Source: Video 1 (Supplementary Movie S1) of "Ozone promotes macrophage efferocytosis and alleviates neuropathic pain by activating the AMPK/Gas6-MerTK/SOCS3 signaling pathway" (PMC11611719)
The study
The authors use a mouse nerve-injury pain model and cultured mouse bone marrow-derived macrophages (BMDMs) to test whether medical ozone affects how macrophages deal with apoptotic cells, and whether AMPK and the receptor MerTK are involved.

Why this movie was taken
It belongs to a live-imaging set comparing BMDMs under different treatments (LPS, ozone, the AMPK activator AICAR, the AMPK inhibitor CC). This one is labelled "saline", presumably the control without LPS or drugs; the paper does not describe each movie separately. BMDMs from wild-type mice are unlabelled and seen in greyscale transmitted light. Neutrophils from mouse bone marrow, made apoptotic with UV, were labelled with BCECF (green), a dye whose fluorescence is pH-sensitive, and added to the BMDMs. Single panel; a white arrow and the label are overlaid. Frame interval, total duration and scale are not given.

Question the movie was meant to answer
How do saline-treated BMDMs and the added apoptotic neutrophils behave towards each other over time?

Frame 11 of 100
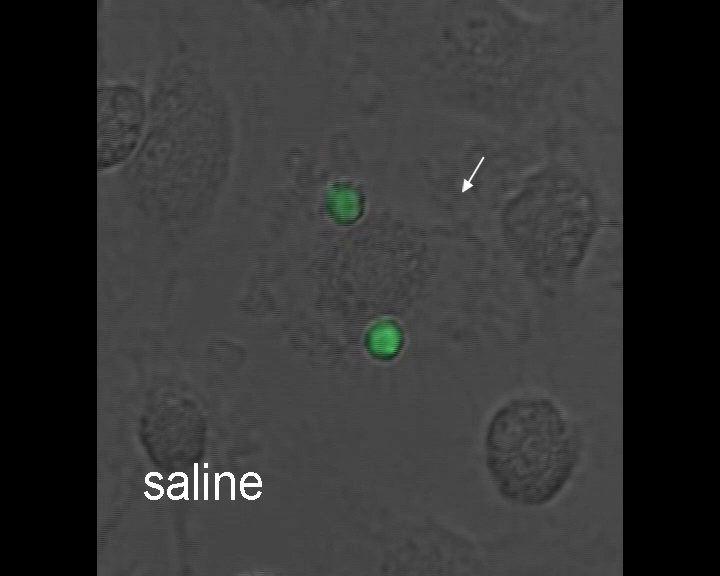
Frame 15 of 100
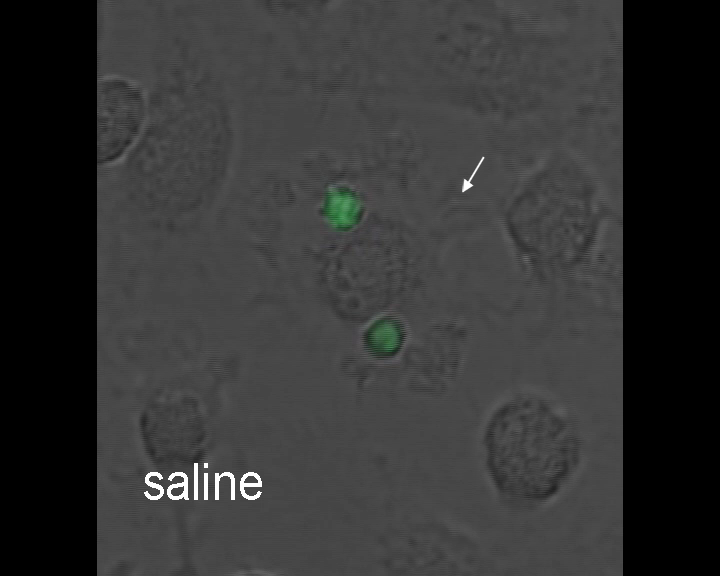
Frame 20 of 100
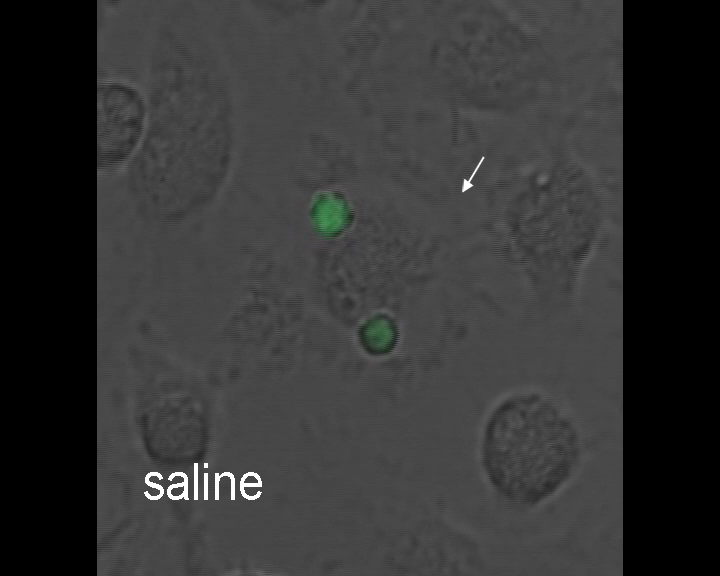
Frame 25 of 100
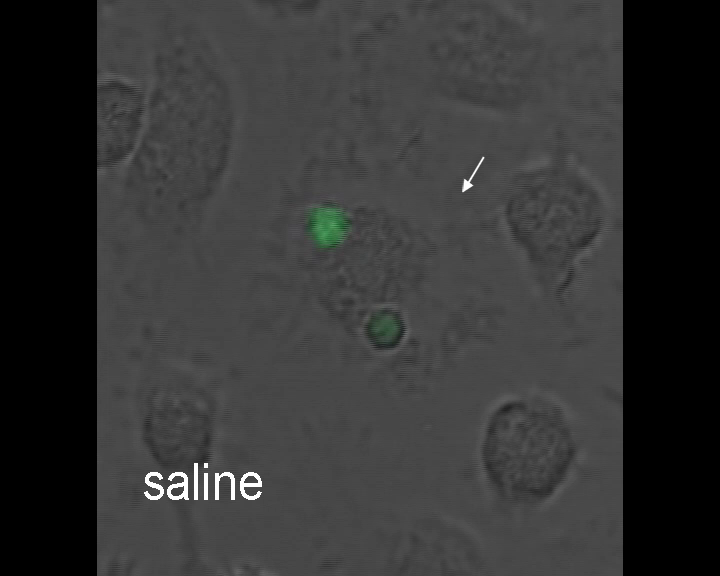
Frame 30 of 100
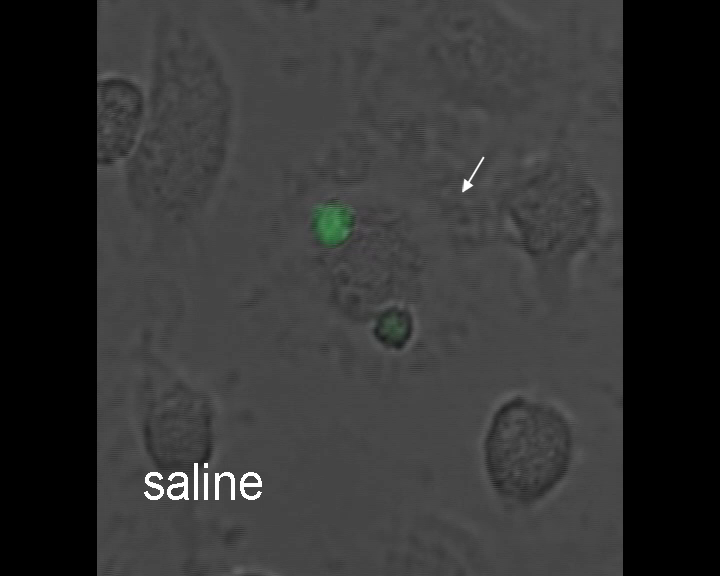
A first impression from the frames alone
Corpse loses nearly all BCECF signal before any sign of engulfment, while its dark rim becomes stronger. Frames: the second corpse is bright at frames 2-11, clearly dimmer at 15, a weak central patch by 25-30 and almost unlabelled by 34-37. Throughout this its rim is complete, dark and increasingly angular. Only later does the rim pale on the side facing the macrophage. The first corpse, on the same cell, stays bright, so general bleaching does not explain the loss. Inference: this corpse leaked dye (secondary necrosis), acidified internally, or was acidified in a tight extracellular contact zone made by the macrophage. Any of these would break the usual reading that BCECF loss means phagosome maturation. In a dimming-based count this corpse would be scored as cleared too early.

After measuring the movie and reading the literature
Corpse fades early, but enclosure is unresolved
One dye-labelled dead neutrophil sitting within a macrophage's outline loses almost all of its displayed green light before its outline changes, but one dead neutrophil with no visible macrophage contact also fades with its outline kept, and the movie cannot show whether the first was already enclosed.

Whether this corpse was inside or outside the macrophage, and why it dimmed, cannot be tested here: there is no z-stack, outside-only label, viability dye or second excitation. What can be tested is the order of events and whether fading needs a macrophage.

Two dead neutrophils meet one saline macrophage. The second settles beside the granular body. Its green signal drops from 62 to 31 between frames 12 and 15 and is nearly gone by 34, while the first stays near 58-75 to frame 67. Their ratio falls from about 1.5 to 0.05 by frame 35. Its transmitted-light rim and halo weaken clearly only after about frame 40. So, in one of two corpses, fluorescence went first and outline later.

Three parts of the first description fail. The rim does not strengthen; its darkness is flat and is unmasked as green leaves. Dimming before frame 12 is largely shared with the first corpse, which then recovers, so focus contributes. And the corpse is not at the cell's edge: moving lamella surrounds it in all eight directions. The first corpse keeps a dark ring while carried in, so a complete rim does not prove that a corpse is outside.

The useful control is one corpse in Movie 4. Motion around it is at blank level in seven of seven measurable directions; its right side meets the picture border and is untested. It loses about 98% of its displayed signal between frames 66 and 102 with its outline kept until near the end. Against it, this corpse first brightened about fourfold, so focus matters. A second, apparently free corpse in Movie 5 becomes a ghost (by eye). A Movie 3 corpse I had taken as free sits at a macrophage edge and was dropped. Three corpses held at macrophages in Movies 2 and 8 keep signal, so neither intrinsic fading nor surface acidification is general.

My favoured reading, inferred, is corpse-intrinsic leak, efflux or acidification (about 45%). Ordinary acidification in an already closed phagosome is close behind (about 32%), focus or display next (about 13%), and a surface contact zone, as on huge dead adipocytes, unlikely (about 8%).

Figure 3, the supplement and the passages read do not mention early fading. Dye escape in secondary necrosis and the ambiguity of single pH dyes are known. What remains is a modest caution: in this assay, BCECF loss alone is not evidence of phagosome maturation.

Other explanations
1. Already enclosed in a tight phagosome and acidified in the ordinary way (about 32%). FOR: corpse 2 is ringed by active lamella in 8 of 8 directions; corpse 1 keeps a dark ring while carried in; corpse 1 later fades over the body with a similar fast step and tail (51 to 22 over 69-73). AGAINST: no cup or enclosing line is seen; halo persists to about 37; softening starts after about 40. Not excluded.
2. Focus, height or display effect as main cause (about 13%; a contributor in any case). FOR: shared early decline (r of frame-to-frame change 0.41 over 3-12), then opposite changes (r -0.81 over 12-20); clipped background; the Movie 4 rise. AGAINST: the loss is lasting, transmitted contrast is steady over 12-38, and the spot narrows rather than blurs. In a confocal section a height change need not blur.
3. Acidification or permeabilisation of a surface-held corpse by a macrophage contact zone (about 8%). FOR: known for very large dead adipocytes. AGAINST: 1 measured corpse without visible contact fades too; 3 of 3 corpses held at macrophages in Movies 2 and 8 keep signal (LPS and CC treatment, so not matched controls); no one-sided front is evident.
4. Photobleaching (about 2%). AGAINST: corpse 1 in the same field holds about 50 more frames. Corpse-specific bleaching is not excluded.

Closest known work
Nearest: PMC8720079 (opened, passages): fluorescent dextrans leave cells during apoptosis-driven secondary necrosis, nearly complete in strongly SYTOX-positive cells. Same: a dying cell loses its dye without a phagocyte. Differs: dextrans in L929 cells, with a membrane dye. Left as new: one BCECF-labelled neutrophil corpse fading within a macrophage footprint, cause unproven.
PMC4878183 (opened, passages): macrophages form acidified extracellular compartments on apoptotic adipocytes, shown by ratiometric CypHer5E/Alexa488. Same: acid at the contact with an uneaten corpse. Differs: very large target, local and transient, with pH controls.
PMC11024195 (opened, passages): epHero ratiometric probe; a single-pKa pH dye confuses uptake with acidification. Differs: not BCECF, not early fading.
PMC5495389 (opened, passages): BMDM and apoptotic neutrophils, AMPK/ADAM17/Mer, CellTracker and pHrodo; no BCECF passage found.
PMC2063393 (abstract only): BCECF efflux in MRP-expressing cells; a possible, untested route.
PMC13649258 (abstract only): DNase activity at phagocytic cups before closure; not pH or dye loss.

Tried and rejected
Rim strengthening: measured, rejected. Uniform bleaching: rejected by corpse 1. Defocus as sole cause: less likely, contribution kept. Movie 3 bottom corpse as a free control: rejected after the contact test. Movie 4 arrow-corpse dip near frame 19: tracker jump; the whole-window sum shows no such deep dip. Movie 5 free corpse: by eye only, not tracked. Movie 8 is clipped at 255 and its sum falls about 38% (695 to about 430), so 'stays bright' there means not lost, not unchanged. Searches (titles and abstracts only) found no report of BCECF loss from surface-held apoptotic neutrophils.

